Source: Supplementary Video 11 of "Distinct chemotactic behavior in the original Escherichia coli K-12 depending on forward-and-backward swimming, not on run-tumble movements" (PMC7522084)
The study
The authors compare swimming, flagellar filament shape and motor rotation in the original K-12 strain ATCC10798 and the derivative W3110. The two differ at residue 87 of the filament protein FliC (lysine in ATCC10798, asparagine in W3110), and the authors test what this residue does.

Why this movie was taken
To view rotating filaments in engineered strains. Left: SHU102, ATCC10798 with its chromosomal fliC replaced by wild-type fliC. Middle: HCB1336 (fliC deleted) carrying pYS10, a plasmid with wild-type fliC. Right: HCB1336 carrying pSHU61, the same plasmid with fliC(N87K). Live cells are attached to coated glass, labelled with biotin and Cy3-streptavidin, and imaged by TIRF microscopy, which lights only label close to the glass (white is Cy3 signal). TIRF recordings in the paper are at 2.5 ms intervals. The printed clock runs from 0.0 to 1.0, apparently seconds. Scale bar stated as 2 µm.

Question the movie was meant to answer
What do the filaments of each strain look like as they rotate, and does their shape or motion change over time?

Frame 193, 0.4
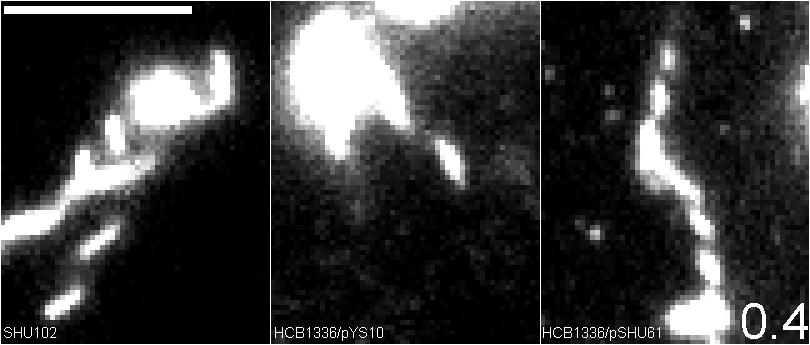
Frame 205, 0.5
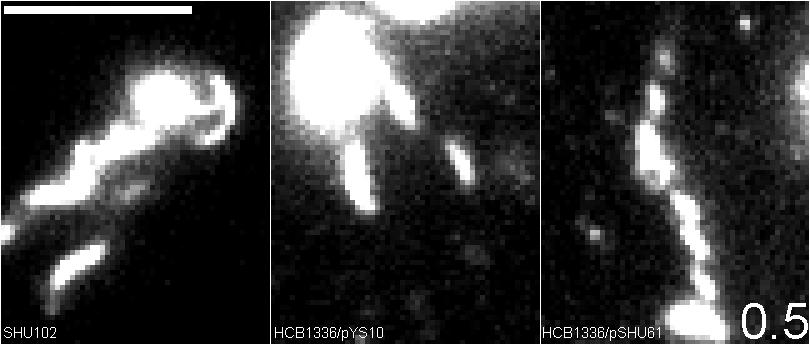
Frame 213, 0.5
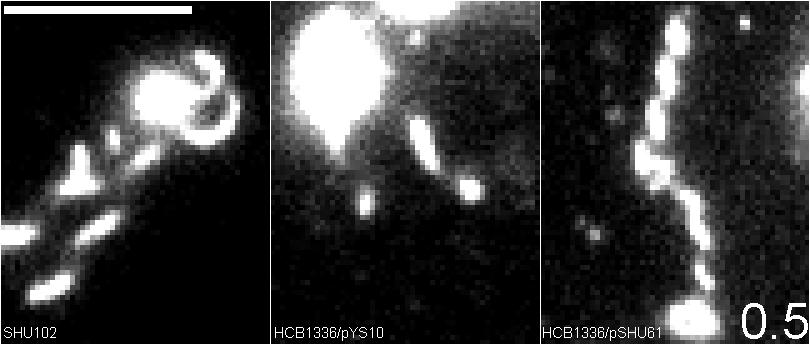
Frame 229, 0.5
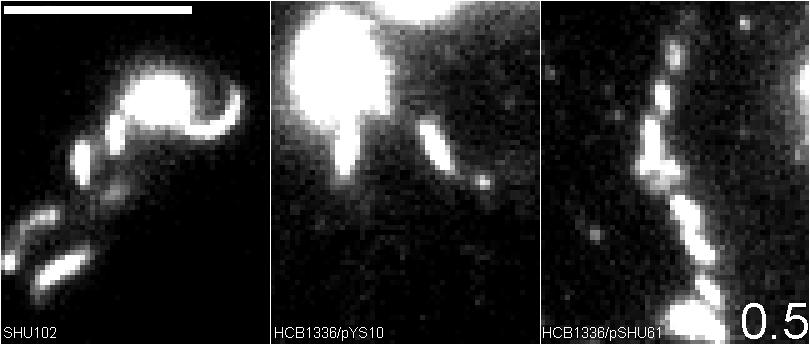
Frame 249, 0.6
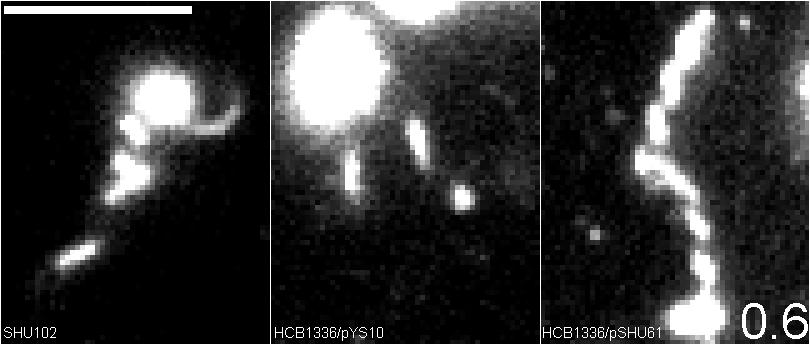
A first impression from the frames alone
The oppositely slanted pieces near the cell and the distal normal turns may be one filament carrying two helical forms. Seen: at frames 229-230 short, oppositely slanted pieces lie in line with the first row's distal normal turn. At frame 253 two short pieces and a long normal turn with a tail make an almost continuous chain. The notes measure outward waves at about 60 per second in the near part and inward waves at about 70 per second in the distal normal part. Established: conversion under reversed torque usually starts at the base and spreads outward. Inference: one clockwise filament, right-handed at the base and left-handed at the tip, would give waves converging on the junction at nearly equal rates. This offers an alternative to assigning all the short pieces to a third filament. It cannot explain frames 175-205, when the normal row beside them still ran outward at a different speed, so a third filament may have been joined later by a converting base.

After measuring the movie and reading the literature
Apparent mixed-handed flagellum is probably overlapping flagella
In one bacterium, short right-handed pieces near the cell and longer left-handed turns beyond them look like one flagellum, but for one of the two rows they clearly turn at different speeds, so they are more likely separate flagella lying end to end; the other row cannot be fully settled.

The test that would settle this, labelling one filament, cannot be run on the video. One cell is available.

When an E. coli motor reverses, its normal left-handed filament can convert to a right-handed form, described as starting at the base. The first reader saw short, oppositely slanted pieces near a SHU102 cell in line with normal turns beyond, and asked whether this was one filament caught midway.

The picture is real, but it joins two cases: the pieces point to the left row's tip around frame 229 and to the right row's around 253.

For the right row the idea fails. Two halves of that row, measured the same way, never differ by more than 0.26 revolution over 13 or 21 frames. The pieces and the right tip differ by more than that in 3 of 3 tested 21-frame windows and 6 of 7 tested 13-frame windows; one window, 222-235, matches. From 226 to 247 the pieces turn 1.7 times and the tip 3.2 times. Each stands still while the other moves, at 226-231 and 251-257. The pieces' outer end does not drift over 226-247, so a moving junction is an unlikely excuse. At 248-251 a normal turn also overlaps the pieces.

The left row is unsettled. Before its reversal both it and the pieces run outward, which for opposite handedness means opposite rotation, so they were then separate filaments. I first reported that their speeds also differed; a re-measurement does not support that, and I withdraw it. After the reversal the evidence is mixed. Against one filament: at 222-226 the pieces turn once while the left tip barely moves, and the pieces keep their 7-frame rhythm. For it: the phase count over 213-226 is close (1.18 and 1.38, although crossings give 2 for the pieces), both are still at 226-231, inner left turns vanish where the pieces end, and a slow outward drift is not excluded. The pieces are still in about half of all frames, which weakens the shared pause. Only about two revolutions are available.

The best account is a separate right-handed filament beside two normal filaments that reverse independently. That is inferred from continuity; the cause of reversal and the pieces' exact form are untested.

The paper reports right-handed switching in SHU102 from this video, and its Supplementary Fig 3 describes both hands on one W3110 filament. Even the surviving alternative would therefore be another example of a described state.

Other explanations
(a) LEFT tip on a right-handed base, about 213-231, after a converting left base replaced or joined the third filament: about 20-25%. For: net rotation 1.18 vs 1.38 rev by phase, inner left turns disappear at the pieces, shared stillness, possible slow outward drift. Against: 222-226 mismatch (0.97 vs 0.19), crossings give 2 revolutions, and the pieces already existed with the opposite rotation and do not change rhythm when the left motor reverses.
(b) RIGHT tip on the pieces, 229-257: about 5%. Rates and pauses differ. A brief state at 252-256 during fast conversion is not excluded, since a moving junction breaks the equal-rate rule.
(c) Third filament merely overlying or bundled with a converting base: overlaps with (a), not separable here.
(d) Artefact of repeated frames or compression: rejected.

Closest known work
PMC7522084 (source; opened, passages and figures): nearest. Same: left- and right-handed parts on one filament. Differs: W3110, curly-to-normal. PMC8291660 (opened, passages): after reversal, normal-to-semi-coiled change proceeds gradually from base to tip, citing earlier imaging; a tumbling model. PMC7326100 (opened, passages): form changes with motor reversal. PMC3605589 (abstract only). Turner et al. 2000 not found in the searches. Left as new: nothing established; at most a possible mixed state in one SHU102 cell.

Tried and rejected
Withdrawn: left-row period 4.3 frames versus 7 for the pieces before 207. Fixed-position crossings there are erratic (mean intervals 5-15 frames by position) and phase shows no rate difference. Plain kymographs mixed the pieces with normal turns; replaced by orientation-filtered ones. The piece phase slips at 218-222; the extra crossings near 246-247 come from an overlapping normal turn. Proximal right-row phase is unusable after about 230. Shared stillness with the left row is weak evidence, because the pieces wait on most revolutions. Windows overlap and are not independent. I did not identify the two short chains after frame 270.

